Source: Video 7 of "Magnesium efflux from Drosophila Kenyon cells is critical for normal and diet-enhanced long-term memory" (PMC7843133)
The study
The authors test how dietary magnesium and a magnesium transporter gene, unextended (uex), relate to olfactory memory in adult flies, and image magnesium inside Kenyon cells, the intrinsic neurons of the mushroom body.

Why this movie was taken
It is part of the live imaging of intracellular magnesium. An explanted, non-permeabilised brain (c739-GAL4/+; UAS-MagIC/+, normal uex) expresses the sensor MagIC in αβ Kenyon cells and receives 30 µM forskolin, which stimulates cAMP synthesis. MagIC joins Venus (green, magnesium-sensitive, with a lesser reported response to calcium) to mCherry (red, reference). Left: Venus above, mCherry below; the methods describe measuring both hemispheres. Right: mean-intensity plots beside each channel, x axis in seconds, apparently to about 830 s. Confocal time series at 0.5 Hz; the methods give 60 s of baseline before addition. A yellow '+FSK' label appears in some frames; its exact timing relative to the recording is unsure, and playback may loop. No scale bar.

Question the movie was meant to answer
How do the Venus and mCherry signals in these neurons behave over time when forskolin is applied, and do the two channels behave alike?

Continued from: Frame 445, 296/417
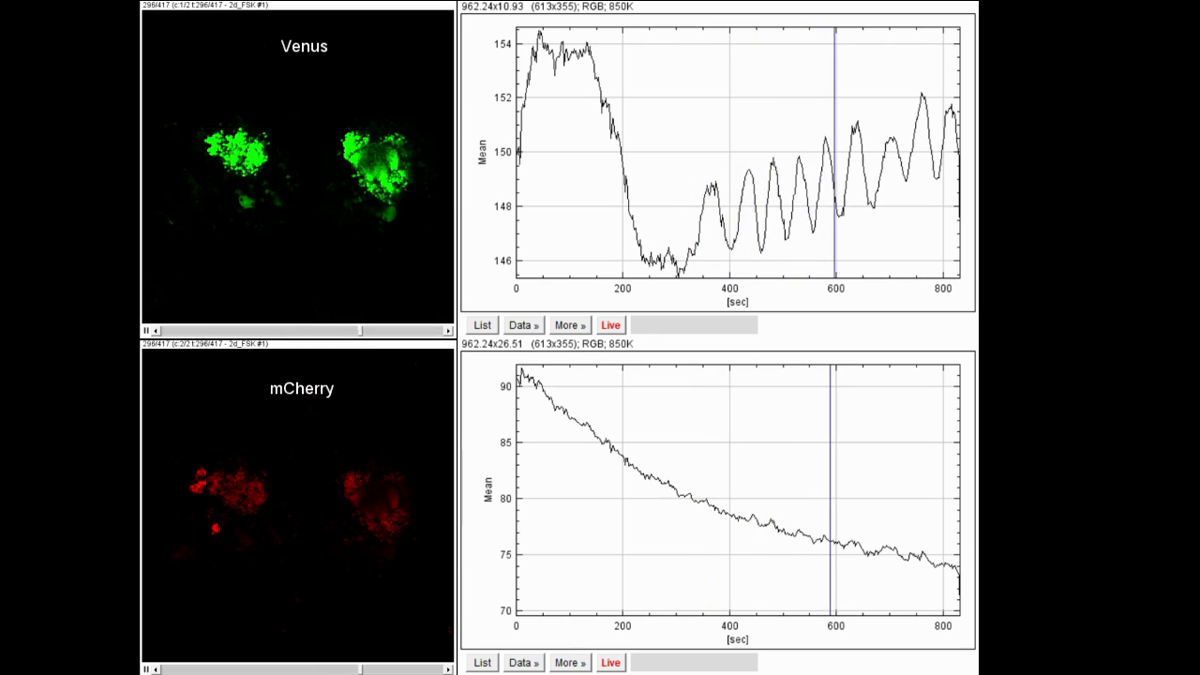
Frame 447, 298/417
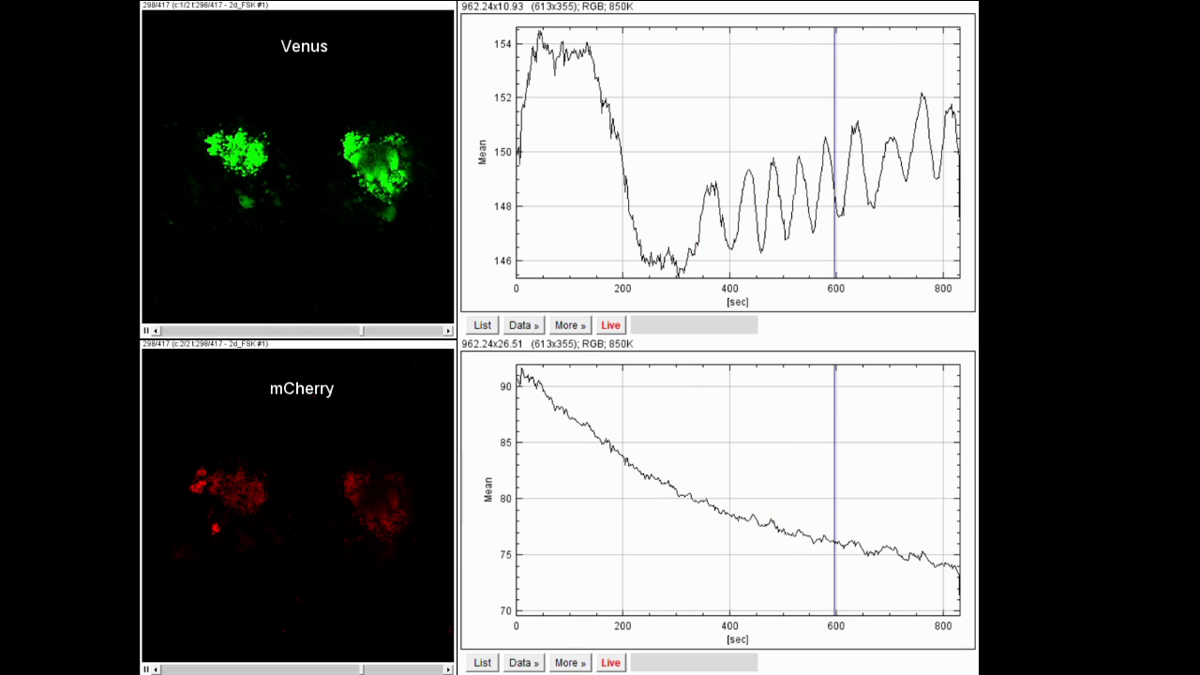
The αβ Kenyon cells are still on the downstroke of this wave, with no change visible by eye over about 4 s: cell bodies in both hemispheres keep their places and brightness. Both trace markers now agree at about 597 s, where mean Venus is near 148.5 and mCherry near 76. This supports the matched-time comparison in my last note, in which the magnesium-sensitive half fell while its reference stayed nearly level. Unsaturated cells in both clusters lose about 0.4% of Venus over these seconds, so the decline proceeds in the two hemispheres together.

Most of the fall is now over, and net magnesium removal, if that is the cause, is probably close to being balanced by entry or release from buffers. mCherry holds level to within its noise, so these seconds favour an ionic component over a focus shift, though calcium is not excluded and a change affecting only the Venus channel would look the same.

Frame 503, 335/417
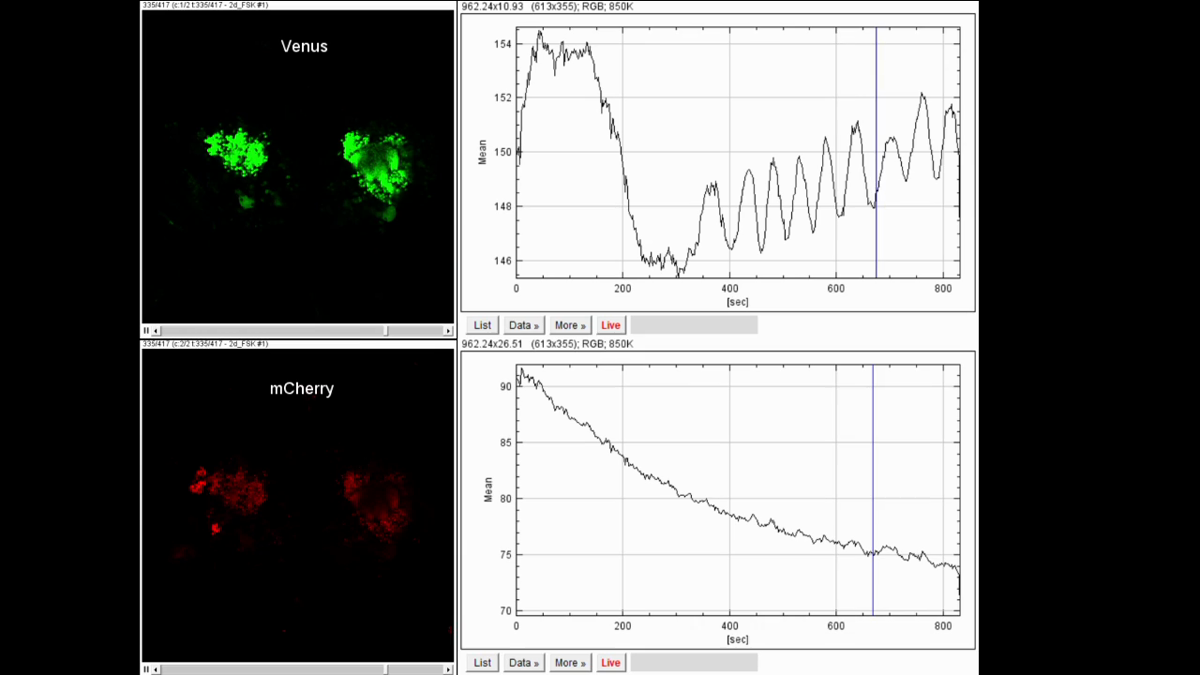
The αβ Kenyon cells have completed another full wave and are turning upward again at about 668 s. Mean Venus bottomed near 147.6 around 608 s, rose to about 151.1 near 640 s, then fell to about 147.9. Both troughs and peaks now come about 60 s apart, against 45 to 50 s before, while the swing stays a little over 2%. A lengthening cycle with preserved size suggests that a step in the feedback has slowed, perhaps ion removal or cAMP breakdown, though one cycle is thin evidence. Both clusters took part, the calyx-side cells gaining about 3% and the others about 1.5%. The cell bodies keep their places.

mCherry fell by about 1% on this downstroke, from near 76 to 75, and bottomed with Venus, so the shared optical component looks larger here. Venus still moved about twice as much. Its ratio to mCherry rose by about 1% trough to trough, but only the calyx-side cluster gained Venus, while the other lost a little. Local drift or unequal bleaching therefore explains the trend at least as well as magnesium gain.

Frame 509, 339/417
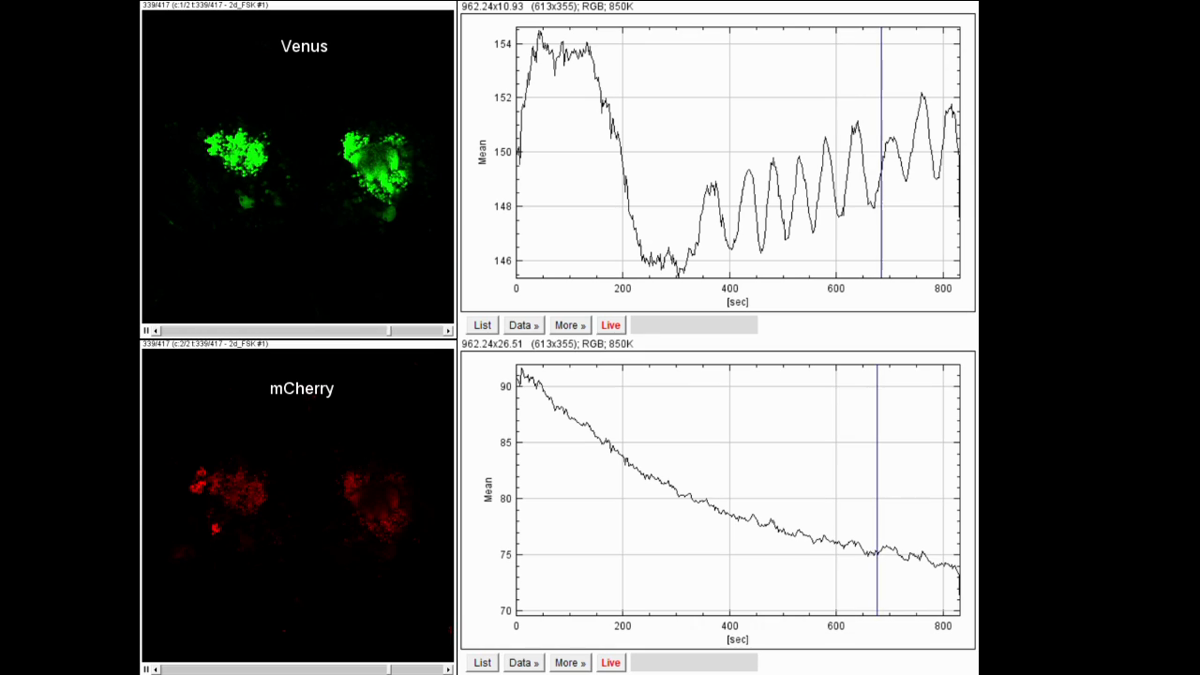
The αβ Kenyon cells begin a new upstroke over these 8 s, while their cell bodies in both hemispheres look unchanged. By frame count this is about 676 s, with the Venus marker running ahead at about 684 s. At matched times, mean Venus has gained only about 0.3% from its trough near 147.9, and mCherry sits close to 75. If magnesium is responsible, entry or release from buffers is just overtaking removal, though calcium could do the same.

The trace carries this rise to a broad crest near 150.5 at about 705 s, lower than the last peak. mCherry also rises there by nearly 1%, about half the proportional Venus gain, so the shared optical component is substantial in this wave.

This crest comes about 65 s after the last, but the next two intervals are nearer 55 s. The slowing I attributed to a feedback step was therefore temporary and may be simple irregularity.

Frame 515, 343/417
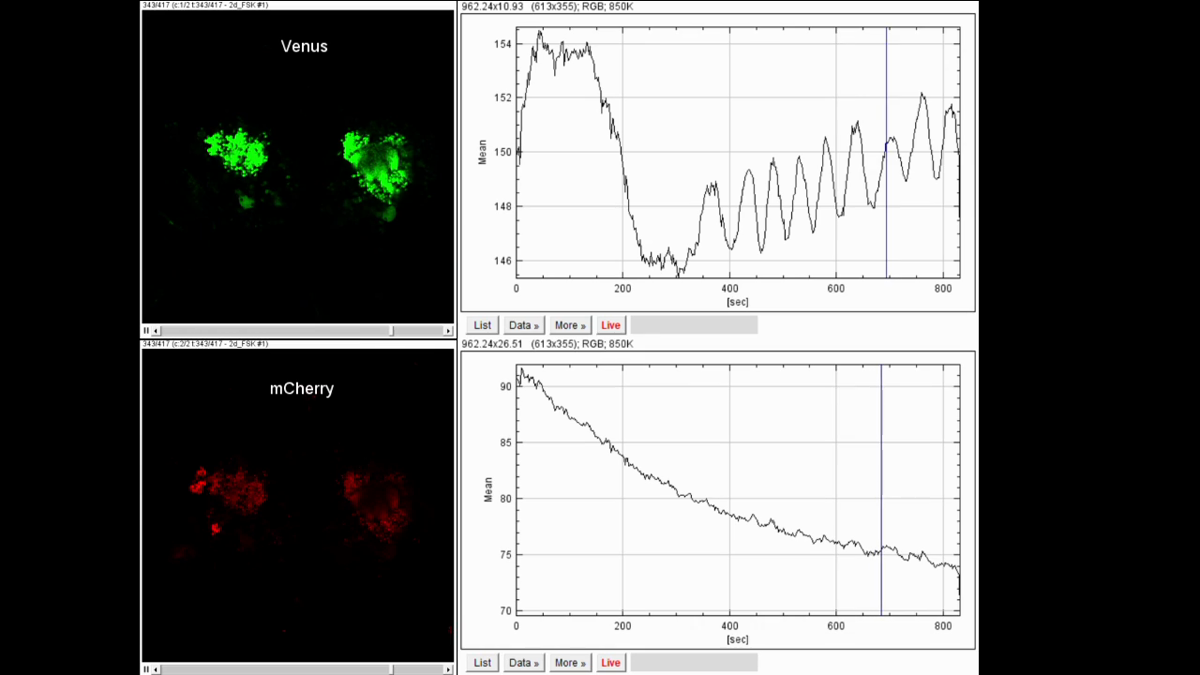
The αβ Kenyon cells are now in the fast part of this wave's upstroke, and the rise is largely one-sided: from about 676 to 684 s unsaturated cells in the calyx-side cluster gain nearly 1% of Venus, while those in the other cluster barely change. By frame count the interval ends at about 684 s, and the Venus marker again leads, at about 693 s. At matched times, mean Venus climbs from about 148.5 to 149.4, near 0.6%. mCherry also rises by up to 0.5%, close to its noise, so the Venus/mCherry ratio barely moves and these seconds alone cannot separate an ionic rise from a shared optical change or bleed-through.

The smaller upstroke of the mean in this cycle, about 1.7% against 2.4% in the two before it, therefore probably reflects one cluster nearly dropping out, not the same cells moving less. In a magnesium reading, the two hemispheres have partly uncoupled. Local axial movement on the calyx side is an equally simple reading, and calcium remains possible.

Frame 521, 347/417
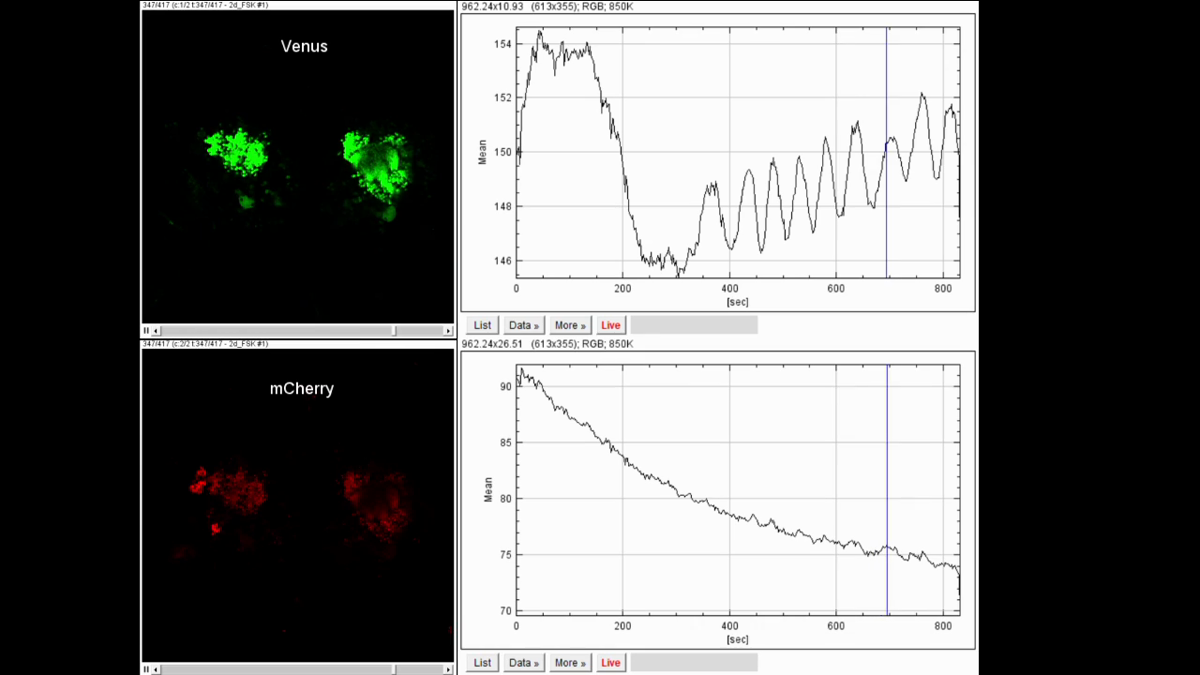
The αβ Kenyon cells finish the fast part of this upstroke and reach the shoulder of its broad crest, at about 692 s. The rise is still confined mostly to the calyx-side cluster, whose unsaturated cells gain another 1.5% of Venus, while the opposite cluster stays level. From about 684 s, mean Venus gains roughly 0.6%, from 149.4 to 150.3. mCherry gains about half that to as much, from near 75.4 to 75.7, so the ratio changes little and these seconds give no strong independent evidence of magnesium entry.

This wave looks more shared than I allowed. mCherry's rise from trough to shoulder is near 1% against about 1.6% in mean Venus, and it too comes from the calyx-side cluster. Within that cluster Venus still gains about three times as much as mCherry. The cells show no sideways movement in step with the wave, so a shared cause would have to be axial: a slight local change of focus or tissue height. That could account for much of this cycle, with an ionic or bleed-through part on top.

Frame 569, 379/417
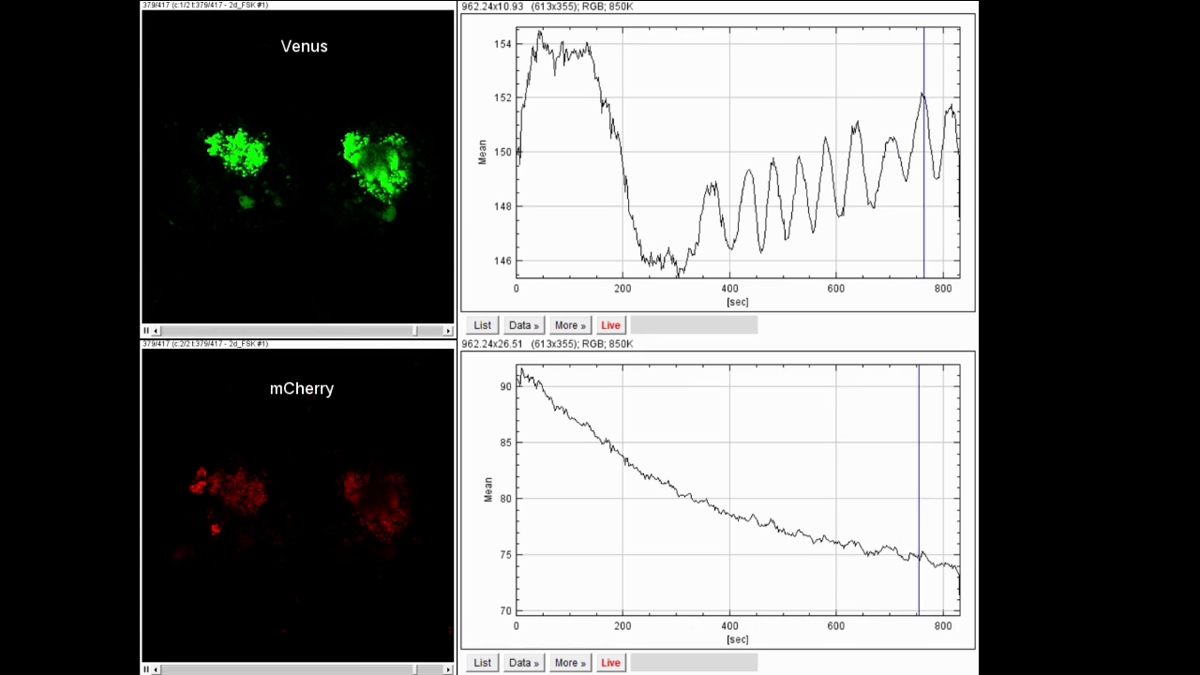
The αβ Kenyon cells have finished the weak wave and are close to the crest of a stronger one, at about 756 s. Mean Venus passed its broad crest of about 150.5, fell to about 148.9 near 730 s, then rose to about 151.6, and is still climbing, already the highest level since the waves began. The opposite cluster, nearly silent in the last cycle, rises again: its unsaturated cells gain about 1% of Venus from the trough, against about 2.5% on the calyx side. The renewed height of the mean therefore comes from the two hemispheres moving together again.

mCherry rises at most 0.8% over the same upstroke, and from 692 to 756 s it falls about 1.3% while Venus gains nearly 1%. The two halves of MagIC therefore separate again, and movement or focus drift explains this wave less well than the last. Renewed magnesium entry or release from buffers is plausible, though calcium or a common change affecting mainly Venus remains possible.

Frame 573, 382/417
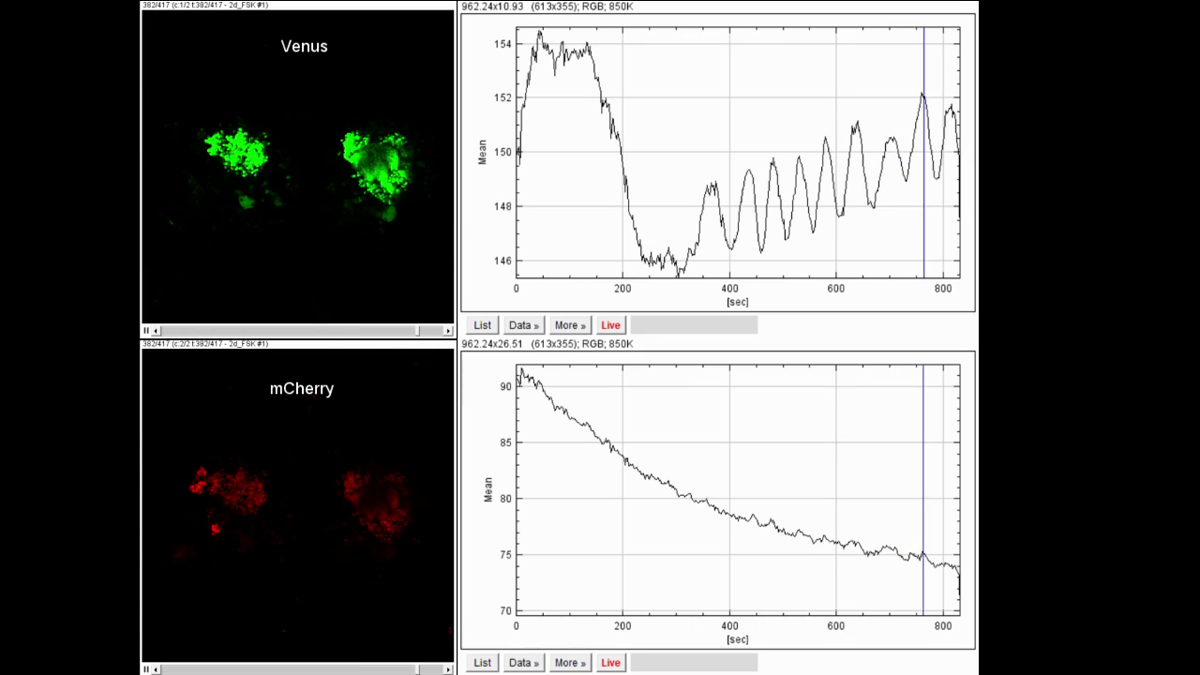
The αβ Kenyon cells reach and just pass the crest of this wave at about 762 s, as both trace markers agree, while cell bodies in both hemispheres look unchanged. Mean Venus gains its last 0.3% or so, tops out near 152.2 at about 760 s and begins to turn. If magnesium drives the wave, entry and removal are momentarily balanced here, though a slow calcium change could crest in the same way.

mCherry makes a small bump at the same time, from near 74.7 to 75.1, so the ratio does not rise over these seconds and they add no independent evidence of magnesium entry.

The coming descent also tempers my last note. By about 787 s the traces show Venus losing about 2% and mCherry about 1.5%, of which bleaching probably explains only around a third. Movement, focus drift or bleed-through may therefore contribute more to this wave than its upstroke suggested, leaving a smaller ionic part.

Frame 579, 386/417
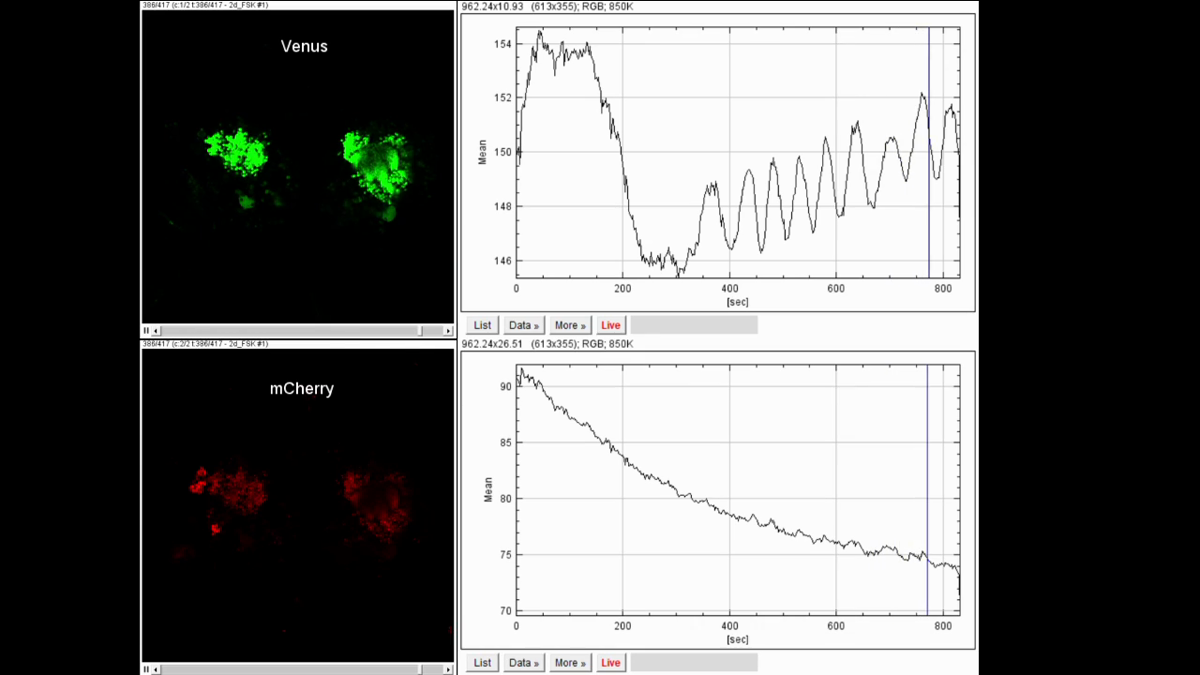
The αβ Kenyon cells turn from the crest into the downstroke of this wave, by about 770 s, while their cell bodies look unchanged in both hemispheres. At matched times from about 762 s, mean Venus slips from near 152.0 to 151.3, roughly 0.5%, and mCherry by about as much, from near 75.1 to 74.6. The Venus/mCherry ratio stays flat, so these seconds cannot separate magnesium removal, or a calcium decline, from movement, focus drift or bleed-through.

The Venus trace steepens just ahead, reaching about 150.5 by 773 s, then rounds into a trough near 149.0. The whole fall takes about as long as the preceding rise, so if it is ionic, removal and entry run at similar net rates. That trough barely exceeds the previous one, near 148.9. The baseline ratio therefore rises here mostly because mCherry fades, which weakens the case for continuing magnesium gain in this cycle.

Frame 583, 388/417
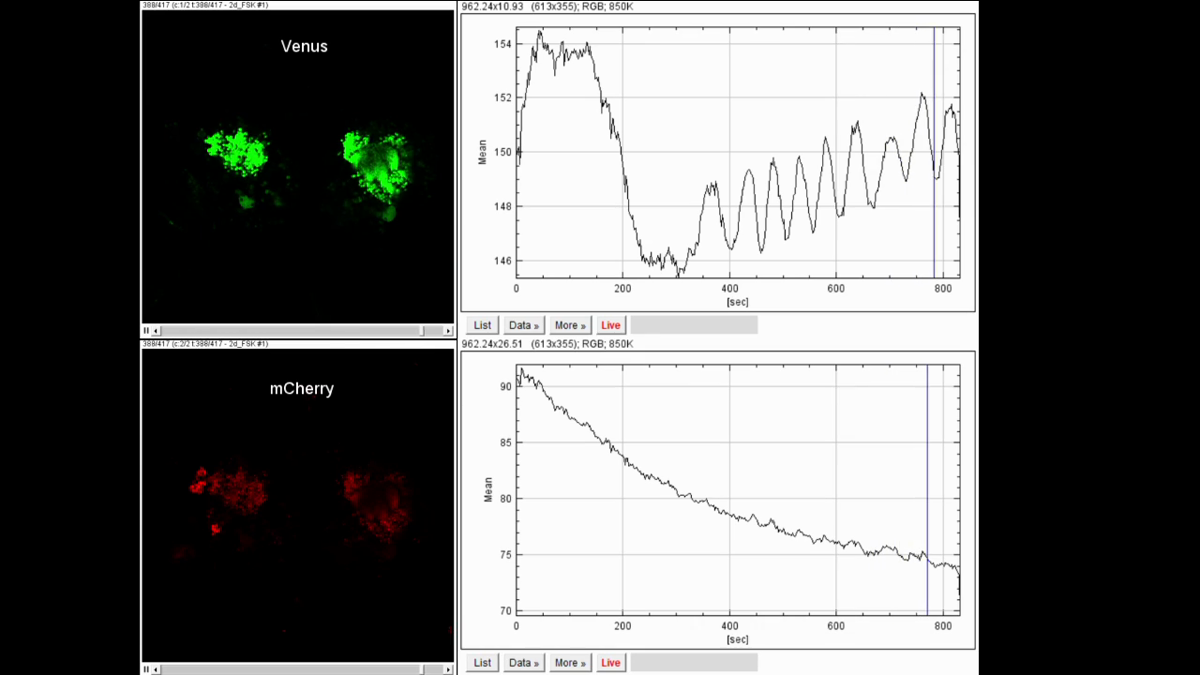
The αβ Kenyon cells are in the fast part of this downstroke, at about 774 s by frame count, and their cell bodies look unchanged in both hemispheres. The Venus marker has run ahead to about 783 s while the mCherry marker still sits near 770 s, so I compare the traces at matched times. Between those times, mean Venus drops from about 151.3 to 149.2, near 1.4%, and mCherry from about 74.6 to 74.1, roughly half as much.

The Venus/mCherry ratio therefore falls modestly, after staying flat just past the crest. Net magnesium removal by extrusion or rebuffering could explain the excess Venus loss, with a calcium decline the main alternative. Bleaching is too slow to explain all of the mCherry loss, so a shared optical component probably remains.

By 783 s the fall is nearly over. Venus stays near 149.0 for only a few seconds before rising again, so any balance between removal and entry is brief.

